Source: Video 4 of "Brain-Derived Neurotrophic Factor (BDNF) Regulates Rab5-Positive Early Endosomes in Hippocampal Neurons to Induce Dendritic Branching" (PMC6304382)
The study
The authors culture hippocampal neurons from rat embryos, express fluorescent Rab5, and examine Rab5 endosomes in dendrites and cell bodies with and without the growth factor BDNF.

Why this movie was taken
It is the control, non-stimulated condition of a photobleaching (FRAP) experiment. A living neuron expressing EGFP-Rab5, a marker of early endosomes, is filmed by confocal microscopy (60X objective) and its cell body is bleached with full laser power. Single panel, inverted contrast: EGFP-Rab5 is black on white. The display is deliberately oversaturated so that endosomes can be seen. The methods give post-bleach images every 7.3 s for 300 s, but also mention 4 s intervals; the interval of this file is uncertain. No clock or scale bar is visible in the frames supplied.

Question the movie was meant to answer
Without added BDNF, how does the EGFP-Rab5 signal in and around the cell body behave over time after bleaching?

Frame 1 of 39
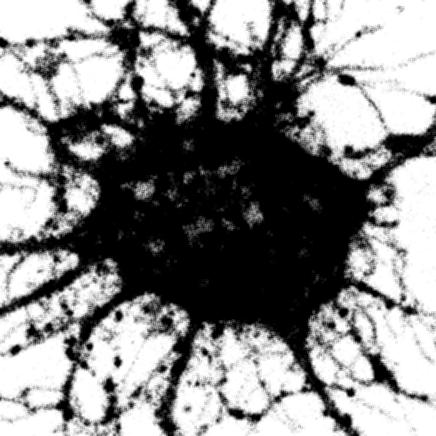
This hippocampal neuron carries its early-endosome machinery throughout a cell body and the many neurites radiating from it. Rab5 is a small GTPase: in its GTP form it sits on early endosomes and recruits effectors that drive tethering and fusion of incoming endocytic vesicles, and after GTP hydrolysis the chaperone GDI can extract it into the cytosol. EGFP-Rab5 therefore reports both membrane-bound and soluble pools. In neurons generally, dynein and kinesins move endosomes along microtubules between dendrites and soma.

Bleaching the soma will destroy EGFP fluorescence there without removing the protein. Any returning signal must come from unbleached Rab5 entering by diffusion or on transported endosomes, with new synthesis probably minor over minutes. Without added BDNF, this measures basal supply.

The soma still appears fully loaded, so this is most likely the pre-bleach state. Its signal is saturated, hiding individual endosomes; the few paler patches are probably regions poor in Rab5, perhaps nuclear or organelle-filled, though the frame cannot identify them. Thick neurites are also filled, while thinner processes and the speckled, veil-like margins between them hold discrete puncta, probably endosomes or small clusters. One frame cannot show whether these are moving.

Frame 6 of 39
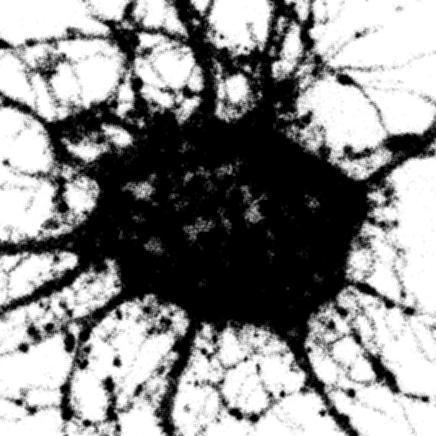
The neuron keeps its soma fully supplied with EGFP-Rab5, so no bleaching has visibly taken effect and the cell is probably still in its baseline state. Saturation could hide modest loss or exchange there.

The periphery now shows that this pool is dynamic without added BDNF, though most endosome-like puncta stay near their starting places. Many are probably tethered, or only jiggling within crowded cytoplasm. One punctum in the speckled margin creeps a short way toward the soma over several frames, too little to establish directed, dynein-driven transport. Beside a nearby neurite, a chain of puncta rearranges into an elongated body on one side and separate spots on the other. Rab5 effectors can tether endosomes and promote their fusion, but close packing or small movements of the neurite itself would look the same here. The neurite framework largely holds its shape, so these are local rearrangements rather than a remodelling of the cell.

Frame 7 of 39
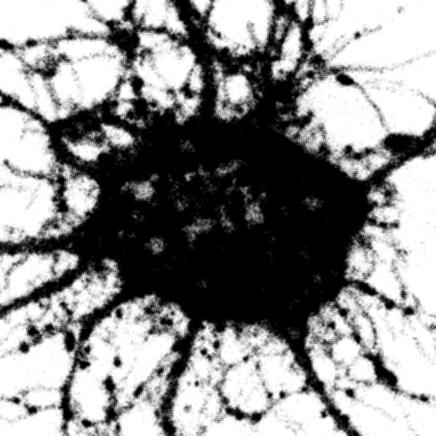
The neuron remains in its baseline state, with the soma still loaded with EGFP-Rab5 and no sign of bleaching. The Rab5-poor patches inside it keep almost the same places and outlines as one frame earlier, so they are probably real regions that exclude Rab5 or hold little of it, rather than detector noise. Slight paling at some of their edges is no larger than frame-to-frame flicker and does not show loss of Rab5.

Around the soma, most larger puncta and the column of puncta beside the nearby neurite also stay put, which fits endosomes that are tethered or paused between runs. One diffuse spot at the soma margin loses its distinct outline. Its endosome may have moved out of the focal plane, or Rab5 may have left the membrane, but a single frame cannot separate these from noise. No directed transport toward the soma is evident over this interval.

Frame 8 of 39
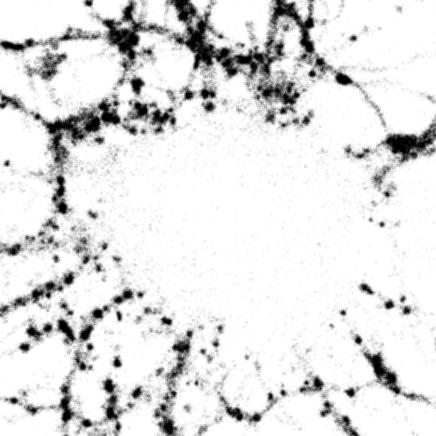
The neuron's soma has now been bleached: its EGFP-Rab5 signal falls from saturated to almost nothing within one frame, far too fast and too uniform for Rab5 to have been degraded or exported. The protein and its endosomes are presumably still there, only dark, so this is the zero point for recovery.

The neurites show two Rab5 pools. Their continuous filling thins sharply, most strongly near the soma, while many puncta stay bright in their earlier places, including beads along processes that had looked solid. The lost filling is probably largely cytosolic Rab5, which can diffuse into the soma and be bleached there during the laser exposure, while dark molecules diffuse out. Rab5 held on endosomes exchanges and moves more slowly, so it is spared. Bleaching light spilling onto the proximal neurites could contribute.

No punctum has visibly entered the soma. Faint haze along one edge could be early re-entry or incomplete bleaching.

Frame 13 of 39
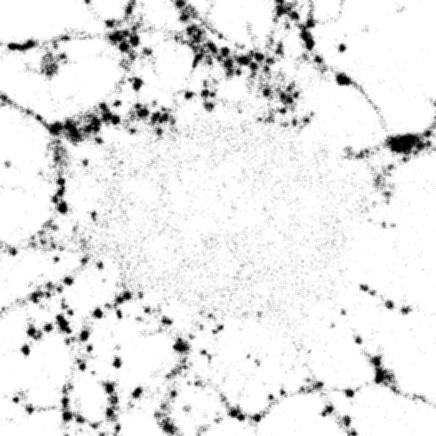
The neuron is beginning to refill its bleached soma, mainly with diffuse Rab5. A faint, fine-grained EGFP-Rab5 haze builds over these five frames, clearest in the outer soma, while a central area stays paler, perhaps over the nucleus.

The neurites lose more of their continuous filling, yet most of their bright puncta hold position. This supports the two-pool reading: soluble Rab5, probably GDI-bound, diffuses in from the neurites as bleached molecules spread out, while endosomes remain largely tethered or paused. Imaging itself may bleach some neurite signal, and some EGFP may recover from a reversible dark state, so not all of the haze need be imported protein.

An unbleached endosome has also reached the soma's border. A bright punctum appears at frame 11 at the base of a neurite, where nothing stood out just after the bleach, and stays there through frame 13. It probably hopped in from the neurite between frames or came from another focal plane, since its nearest neighbours have not moved. Far from the soma, one punctum outside a neurite shifts steadily a short way somaward. No bright endosome has yet crossed into the soma, so basal delivery looks slow so far.

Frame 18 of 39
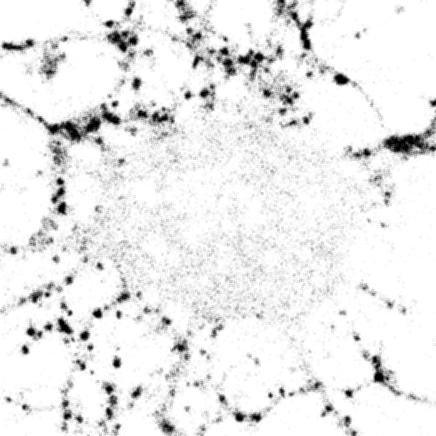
The neuron delivers a bright Rab5 endosome into its soma without added BDNF. The punctum that had waited at the soma border, at the base of a neurite, jumps in at frame 14, pauses for about two frames, then runs deeper, ending roughly six of its own widths from where it stood at frame 13. The link across the first jump is inferred, but no other punctum of that brightness is nearby and the later steps are short. Its stop-and-go course fits motor-driven transport along microtubules, though the motor cannot be named and a fine process crossing the soma could carry it.

The diffuse pool meanwhile deepens more slowly, mostly in the lower and outer soma, and stays far below the saturated baseline. Small pale islands stand out within it, probably organelle- or nucleus-filled regions that exclude Rab5, so the haze looks cytoplasmic. Neurite filling and some puncta weaken, consistent with exchange for bleached Rab5, although imaging bleach or focus drift would also dim them.

In the thin process beyond the upper soma, a large Rab5 body slides along the process at frames 15-16 and returns to its starting place by frame 18. Most other puncta stay put, so delivery to the soma is real but sparse.

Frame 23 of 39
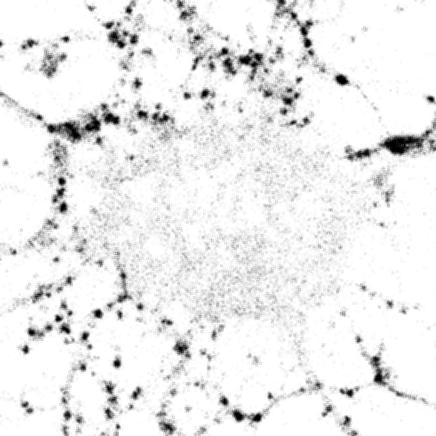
The neuron carries the newly arrived endosome a little deeper into its soma. The punctum stays visible in every frame of this interval; it lingers until frame 20, then shifts inward by about two of its own widths. With its earlier run from the soma border, this makes a repeated pause-and-move course in the inward direction, which fits motor-driven transport better than jiggling in crowded cytoplasm. Its origin farther out in a neurite was not seen, and one such endosome adds little to overall recovery.

The diffuse EGFP-Rab5 pool gains only slightly, mainly as a denser patch in the lower soma, while the pale islands persist. Rab5 there may be reloading onto crowded bleached endosomes too small or dim to resolve, or the cytoplasm may simply be thicker.

In a distant neurite, an elongated Rab5 body resolves into separate puncta over the last frames, probably clustered endosomes moving apart, although a focus shift could contribute. Most other puncta stay anchored, so basal traffic remains mostly local.

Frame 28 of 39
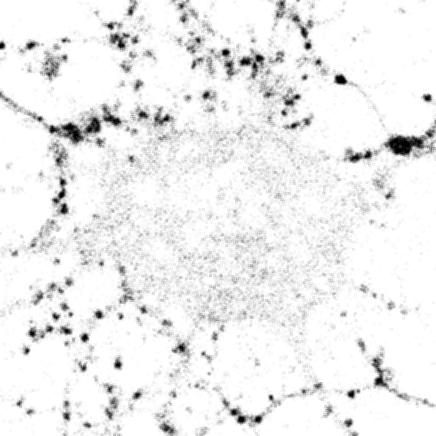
The neuron's soma now refills so slowly that any gain in EGFP-Rab5 over these five frames is close to flicker. The haze spreads slightly more evenly into the outer soma while the pale islands remain. The quickly diffusing soluble pool has probably largely mixed, leaving slower exchange on endosomes and slow delivery from neurites, though imaging bleach could also offset real import. The endosome that entered the soma now stops and holds its place, perhaps tethered, and no second bright endosome is seen entering.

In the thin process beyond the upper soma, the large Rab5 body again slides about one of its own widths along the process at frames 25-26 and comes back by frame 28, repeating its earlier excursion. Such to-and-fro motion fits opposing motors or an elastic tether, or slippage of the process itself.

In a neurite swelling beside the soma, an elongated Rab5-rich body becomes a rounder mass with a separate lobe, as expected of clustered endosomes shifting or separating, although the swelling itself may have changed shape. A fine neurite meeting the opposite lower soma margin loses signal from its filling and junction punctum, consistent with exchange for bleached Rab5, or a slight focus shift.

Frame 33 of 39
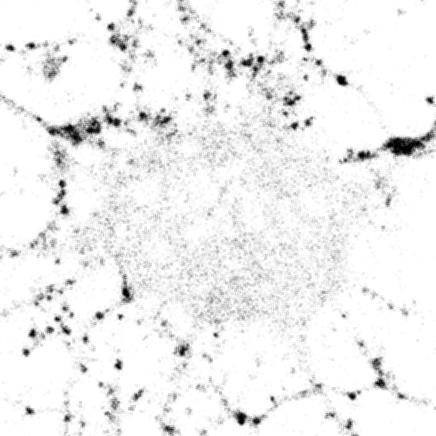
The neuron rebuilds a bright Rab5 body at the edge of its soma, where a fine process meets the lower margin. This junction already held a bright body after the bleach, which had since faded to a loose string of weak puncta. A neighbouring punctum on the soma margin now steps toward the junction between frames 30 and 31 and is gone from its place at frame 32, exactly when a compact, bright body appears there. That endosome therefore probably joined the weak membranes at the junction, although a contribution from another focal plane cannot be excluded. By frame 33 the body is elongated along the margin, with a tapered tail; it has not entered the soma.

Elsewhere, two neighbouring puncta in a lower neurite come together into a larger spot, consistent with Rab5-supported tethering or fusion, though resolution cannot tell these apart. A distant punctum advances a short way along its neurite.

The somatic haze barely gains, so diffuse recovery remains near a plateau far below baseline. The endosome delivered earlier stays where it stopped in the soma, dimmer but still distinct from the haze, as expected if it is tethered while exchanging Rab5 or being bleached by imaging.

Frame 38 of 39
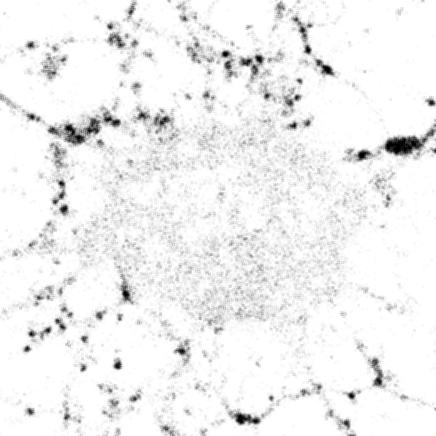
The neuron can move an endosome along a neurite without added BDNF, though this traffic does not refill the soma. In the thin process beyond the upper soma, the large Rab5 body barely moves at first, then slides somewhat less than two of its own widths along the process, away from the large swelling beside the soma and up to a neighbouring punctum. It keeps its brightness and looks stretched along its path. This is its third such excursion; it returned after the first two, and here it is still displaced when the interval ends. Opposing microtubule motors or a tether that slips could produce this, as could sliding of the process itself. Microtubule polarity here is unknown, so no motor can be named.

The Rab5 body at the lower soma margin creeps a short way up the margin at frames 34-35, then returns to the junction, slightly weaker; it does not enter the soma, probably because it is tethered. The endosome delivered earlier remains parked inside the soma, faint but still distinct. The diffuse pool hardly changes and remains far below baseline. In this plane, basal recovery has come mainly from diffuse Rab5, with a single bright endosome followed in from the soma border.

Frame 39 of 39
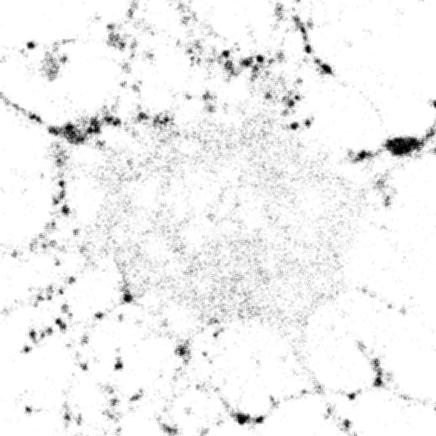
The neuron ends the film with its soma still only faintly refilled: over this last interval the EGFP-Rab5 haze and its pale islands change no more than flicker, so diffuse recovery remains near its plateau, far below baseline.

The Rab5 body at the lower soma margin becomes more compact and its tail weakens, while its brightest part shifts slightly outward, toward the fine process. It is therefore still not entering the soma; its endosomes probably remain tethered or paused there, though one step is too small to assign a direction of transport. In a lower neurite, an elongated Rab5 body resolves into two puncta with a gap between them, which favours clustered endosomes over one fused compartment, although a focus shift could also separate them. The endosome delivered earlier is still where it stopped inside the soma, now weak but just distinguishable, and most other puncta hold position.

Without added BDNF, then, endosomes here mostly rearrange locally, one bright endosome has travelled in from the soma border, and soluble Rab5 probably accounts for most of the limited somatic recovery. Dim or out-of-plane endosomes could also have entered unseen.

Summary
Rab5 cycles between endosome membranes, where it supports tethering and fusion, and a soluble pool kept in the cytosol by GDI. Before bleaching (frames 1–7), EGFP-Rab5 saturates this neuron's soma and fills its thick neurites, while peripheral endosome-like puncta mostly hold position. At frame 8 the soma is dark. The neurites lose much of their continuous filling but keep bright puncta, revealing a mobile, probably soluble pool and a slower, membrane-bound one.

From frame 8 a diffuse haze returns to the soma, fastest at first: about half its final gain is made by frames 12–13 (roughly 33 s at 7.3 s per frame, or 18 s at 4 s), and by frames 23–28 it nears a plateau far below baseline. Meanwhile one bright endosome appears at the soma border (frame 11), jumps in (frame 14), and by frame 23 has moved stepwise about eight of its own widths inward; it then stays put, dimming, to frame 39. A second Rab5 body forms at the lower soma margin at frame 32, apparently as a neighbouring punctum joins it, and does not enter. A large body on the upper thin process makes three short excursions, returning from the first two. The film ends about 226 s or 124 s after frame 8.

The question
The movie answers this partly. Without added BDNF, the somatic EGFP-Rab5 signal recovers weakly, mainly as diffuse haze: absent at frame 8, evident by 13, and little changed between 33 and 39. Around the soma, neurite filling and many puncta dim, while most puncta that can be followed end within about one punctum width of where they began. One bright endosome is followed from the soma border into the soma; its earlier path in a neurite was not seen, so endosome delivery occurs but contributes little.

Saturation before bleaching prevents a recovery fraction from being read by eye, and dim or out-of-plane endosomes may be missed. Imaging bleach, focus drift and the uncertain interval limit kinetic claims. One unstimulated cell cannot show how BDNF changes this behaviour; the BDNF film reaches a deeper haze, but in a different cell, at a display saturation that cannot be matched.

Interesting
First, the endosome that enters the soma does so in steps: a wait at the border, a jump, a pause, a run, then a long stop (frames 11–39). Switching between motor-driven runs and tethering would produce this; the inward path is secure apart from one inferred jump, the mechanism is not. Faster volumetric imaging with a microtubule marker and acute dynein inhibition would test it.

Second, the large Rab5-rich swelling in the process beside the upper soma loses only about a third of its signal from frame 8 to 39, while groups of puncta elsewhere lose about half to three quarters. Imaging bleach alone should dim them alike, so much of the extra loss is probably exchange with bleached Rab5; in other cells about four fifths of endosomal EGFP-Rab5 is exchangeable [PMC8106955]. The swelling may exchange slowly, hold a large reserve, or belong to another neuron. Bleaching it alone, with a cell-fill marker, would test this.

Third, the large body on the upper thin process slides out and back at frames 14–18 and 24–28, then out again from 34. Opposing motors, an elastic tether, or sliding of the process could explain repeated excursions along the same path; the motion is clear, the cause unknown. Imaging a membrane marker in the same process would separate endosome movement from process movement.

